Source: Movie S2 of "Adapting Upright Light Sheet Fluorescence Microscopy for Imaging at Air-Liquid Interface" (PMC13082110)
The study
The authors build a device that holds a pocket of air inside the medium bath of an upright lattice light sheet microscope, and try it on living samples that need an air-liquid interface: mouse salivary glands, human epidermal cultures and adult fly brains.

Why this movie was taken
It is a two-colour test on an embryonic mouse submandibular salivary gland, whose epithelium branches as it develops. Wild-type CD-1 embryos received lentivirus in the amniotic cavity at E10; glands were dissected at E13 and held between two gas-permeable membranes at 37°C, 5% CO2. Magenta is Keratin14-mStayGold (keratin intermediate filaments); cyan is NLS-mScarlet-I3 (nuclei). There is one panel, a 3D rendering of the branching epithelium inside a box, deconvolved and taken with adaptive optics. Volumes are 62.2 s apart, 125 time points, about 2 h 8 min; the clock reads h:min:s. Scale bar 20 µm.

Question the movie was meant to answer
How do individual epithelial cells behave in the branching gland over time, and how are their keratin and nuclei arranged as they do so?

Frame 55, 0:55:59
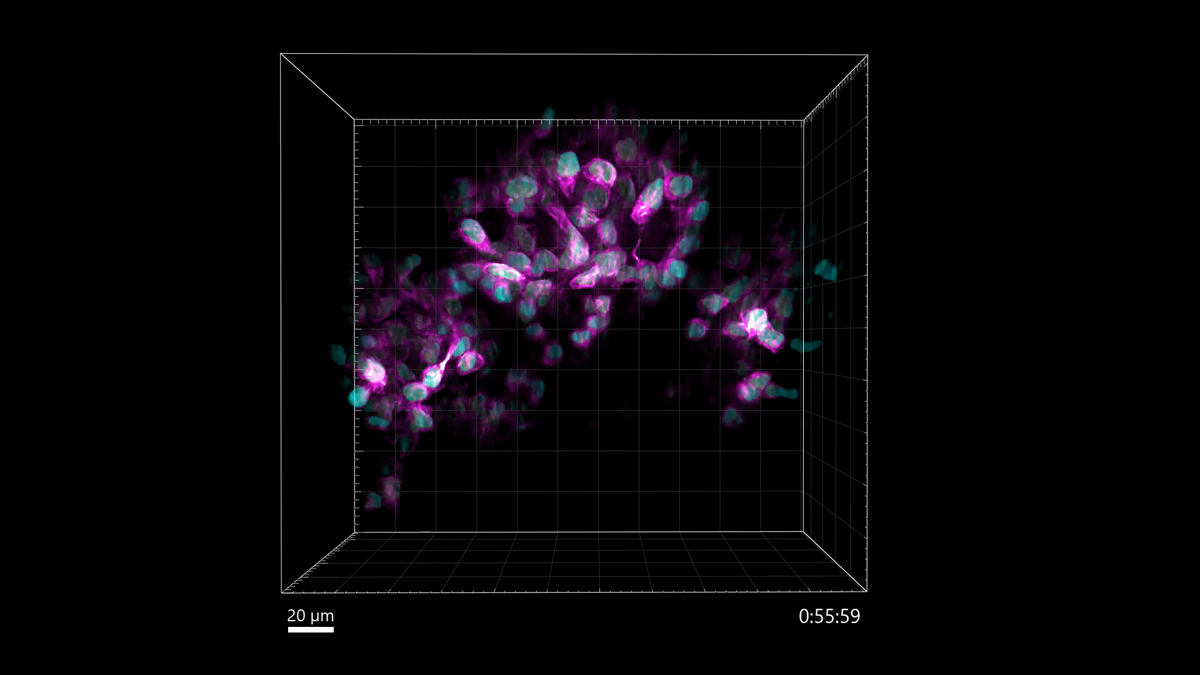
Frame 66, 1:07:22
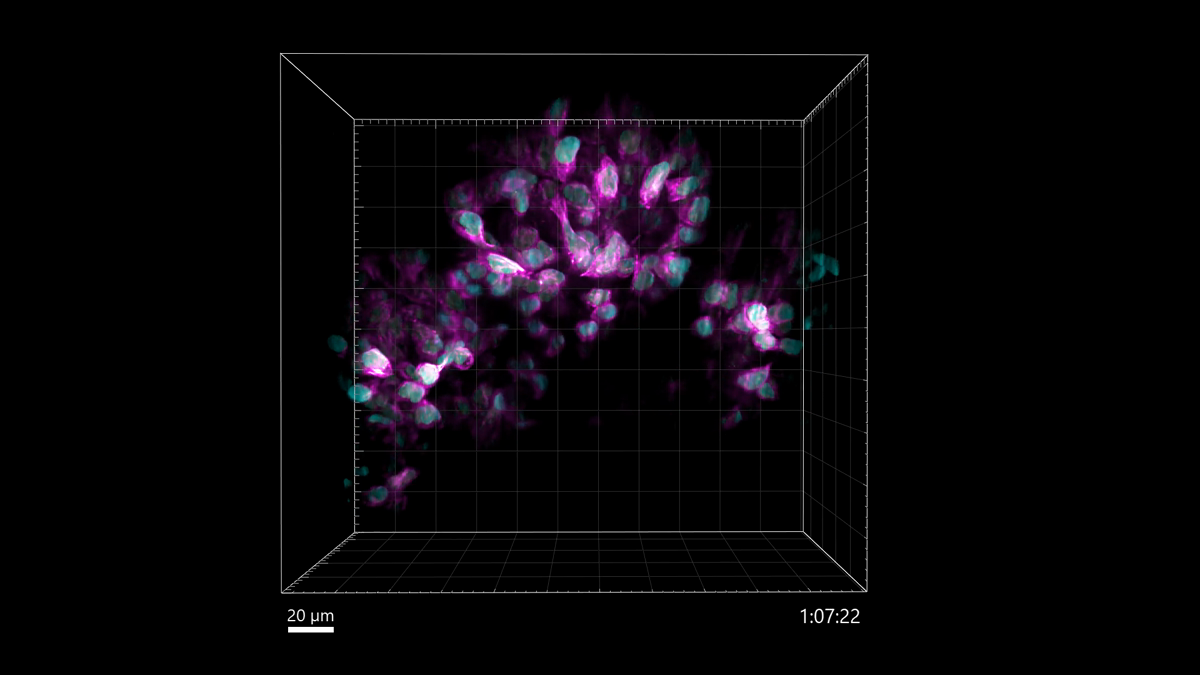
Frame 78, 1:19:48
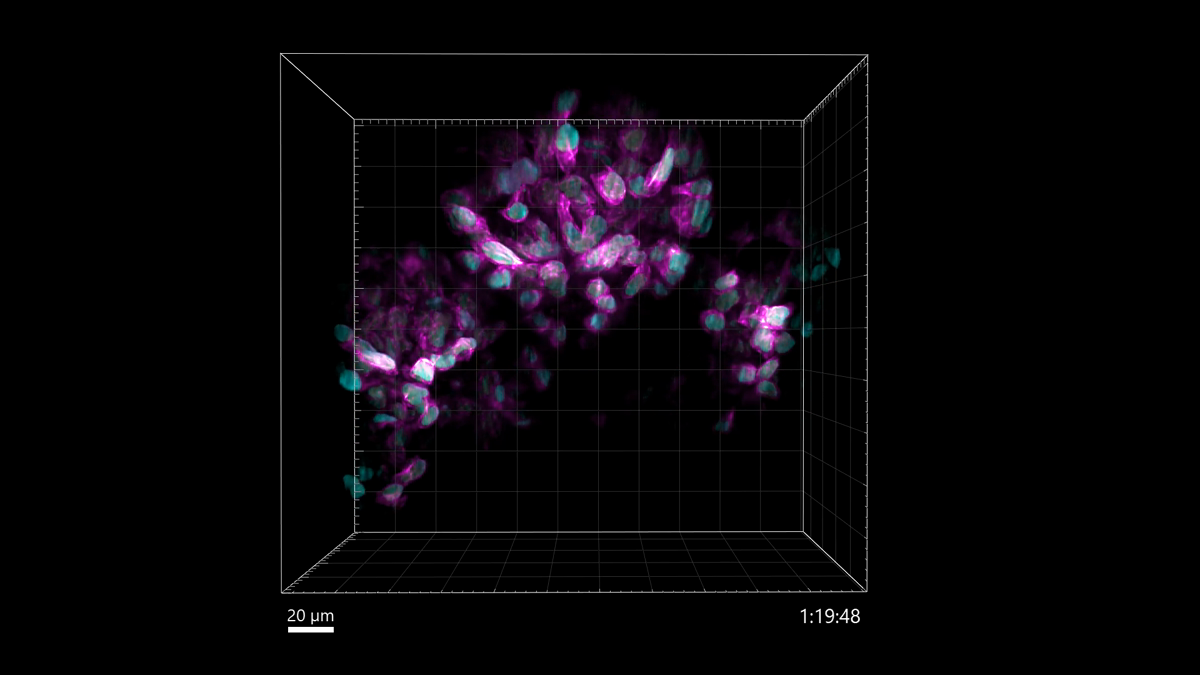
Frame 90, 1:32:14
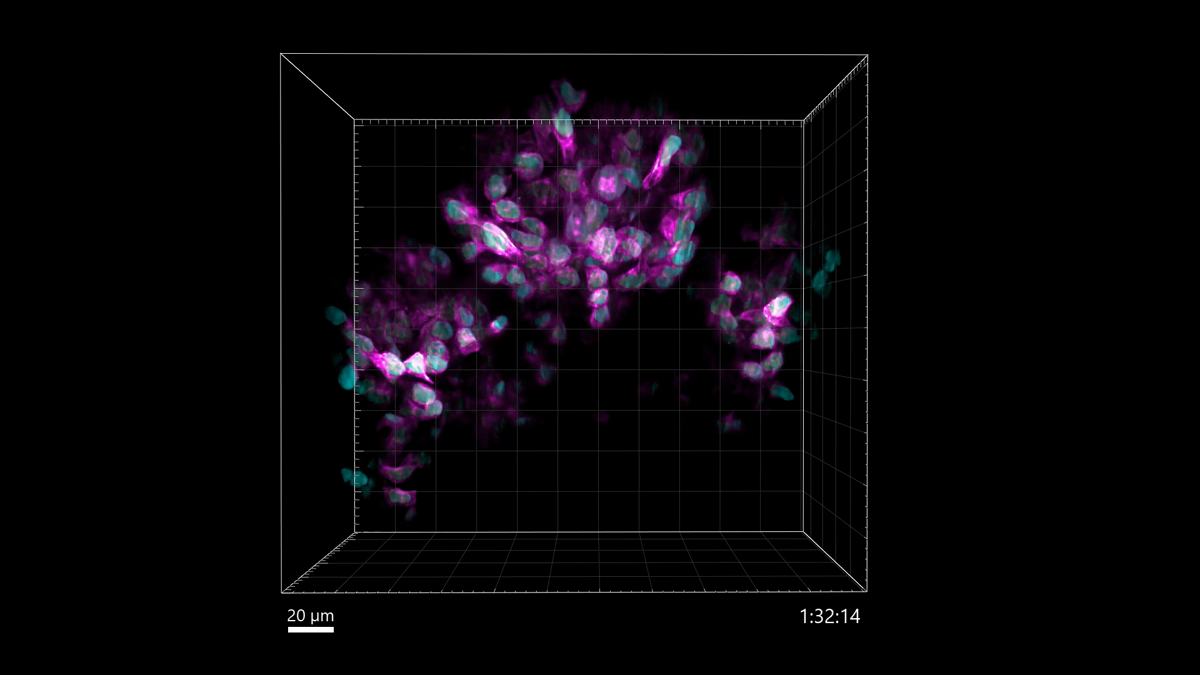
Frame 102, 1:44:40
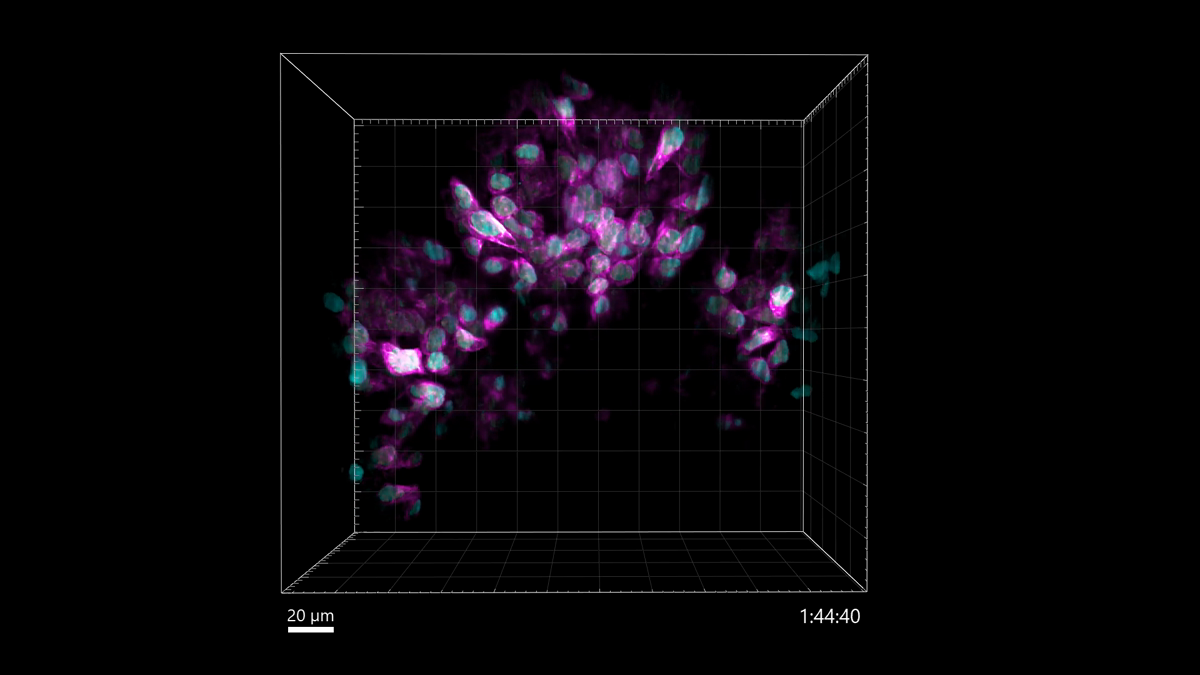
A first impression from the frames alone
Keratin-channel signal gathers into a band, patch or ring at the middle of mitotic cells and clears before cleavage. Frames: all three cells that disperse their NLS reporter gather keratin signal centrally as a band then patch in the first, a blocky patch near frame 96 in the second, and an open ring in the third. The signal disperses before each cell splits. Established: in other cells, mitotic keratin forms cytoplasmic granules or stays as a peripheral cage, so a single central body is unusual. Inference: band versus ring is what a metaphase plate or its surround looks like edge-on and face-on, so the label may coat chromosomes, encircle the spindle or be trapped there. Clearance before two daughters appear, rather than splitting into two plates, argues against simple chromosome coating and could fit reversal of mitotic keratin phosphorylation.

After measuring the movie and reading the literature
Keratin label forms two-ended shell in mitosis
In all three dividing cells found in a living mouse salivary gland the keratin label gathers at the cell centre for about 15 to 23 minutes, and in two of the three it forms a hollow, two-ended shell roughly lined up with the coming division, which dissolves as the cell splits.

The decisive tests are missing: the keratin movie has no tubulin or DNA marker, only a rendering is available, and native K14 was not stained. What follows is a pattern plus an inference.

In all three mitoses recognised, keratin label leaves the nuclear surroundings, gathers at the cell centre for about 15 to 23 minutes and is gone as the cell cleaves. In the cleanest cell the centre rises to 2.4 times the surrounding cytoplasm and falls to 1.2 while total signal stays nearly level, so material is moved. Contrast alone proves little: 23% of 489 interphase samples have a ratio of at least 1.9. The case rests on timing within each cell and on shape.

Shape is informative in two of three cells. Cells 1 and 3 show a hollow ring with brighter ends. Its long axis is roughly parallel to the division axis, at about 28° in cell 1 and 86-94° in cell 3; the widest end separation falls at 30° and 90-105°. The ends stand about 8 µm apart, then reach 10.7-12.6 µm in the last one to three frames before fading. That resembles spindle poles. Cell 2 shows no such widening, and its nuclear channel is also raised in the body.

The first reader asked whether the label coats chromosomes, surrounds the spindle or is trapped there. The histone movie was measured as a control. Its rosette is as large as the keratin body and tumbles, so neither size nor a single angle excludes chromosomes. But at anaphase histone forms two bars across the axis that stay clear for several frames, and keratin forms none; it goes diffuse. I therefore favour a shell on or around the spindle at about 60%, with chromosomes at about 20%. The cause of release, and whether native keratin does this, is untested: the label is an extra tagged copy under a strong promoter.

The searched text, Figure 2, Figure S1 and the supplement excerpts do not report it. A spindle cage is an accepted pattern for vimentin. The nearest live work opened, keratin 8 in the mouse blastocyst, describes persisting border dots and diffuse cytoplasm. What remains new is a central K14 body in three of three gland mitoses, two-ended in two. The claim covers these three cells in one explant only. Next: raw planes, a DNA dye with a tubulin label, and K14 staining of glands without virus.

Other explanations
1. Label on chromosomes (plate edge-on, rosette face-on). About 20%, raised after measuring the control. For: the H2B rosette in Movie S1 measures about 8-12 x 4-9 µm over frames 31-52, much like the keratin body, lasts ~20 min, and its projected angle changes a lot (20-144°), so orientation in any one frame proves little. Cell 2's lobed block resembles one. Against: at anaphase the H2B signal becomes two bars lying across the axis, still clear for at least 5 frames (53-59); no such bars are seen in keratin, which goes diffuse instead. Two ends ~8 µm apart persist ~10 min in cell 3 before widening.
2. Perinuclear keratin cage that collapses and passively surrounds spindle and chromosomes: not separable from the leading idea; a possible mechanism of it.
3. Vesicles or aggregates gathered at spindle poles. About 10%. For: NLS-channel puncta travel with the foci in cell 2. Against: a continuous shell that turns diffuse within 1-3 frames.
4. Crosstalk or rendering overlap. About 7%. Against: NLS flat at keratin peaks in many body frames of cells 1 and 3; onset and loss timed to mitosis in 3 of 3. For: NLS raised in cell 2; static contrast is common in interphase cells.
5. Effect of over-expressed or tagged keratin: open; it concerns meaning, not presence.

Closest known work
Nearest opened: PMC4355630 (passages), Krt8-YFP knock-in mouse, live trophectoderm divisions. Same: live mouse epithelium, diffuse keratin rises in mitosis. Differs: dots persist at borders, particles stay in cytoplasm; no central body described. What is left as new: a central K14 body in a branching gland, two-ended in 2 of 3 cells.
PMC6744490 (passages): states mitotic vimentin either cages the spindle or disassembles; its own cells move it to the cortex. Same kind of pattern; differs in protein and in being cultured cells.
PMC10506380 (passages): review of mitotic vimentin phosphorylation; bears only on release.
PMC5431095 (keyword find, no match).
From memory, not checked: keratin cages around the spindle in PtK and HeLa cells.

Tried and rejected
Possible fourth mitosis, lower right of the left bud, frames 1-48: no NLS dispersal, rejected. Core/shell contrast as evidence on its own: rejected, 23% of interphase samples match it. It is also weak for cell 1's ring (1.1-1.3, frames 69-73) because of the dim centre. Threshold-based orientation: unstable. Size as a way to exclude chromosomes: rejected, the H2B rosette is as large. The first reader's point that the label clears rather than splitting is partly right: ends widen in 2 of 3 cells, but no chromosome-like bars form.

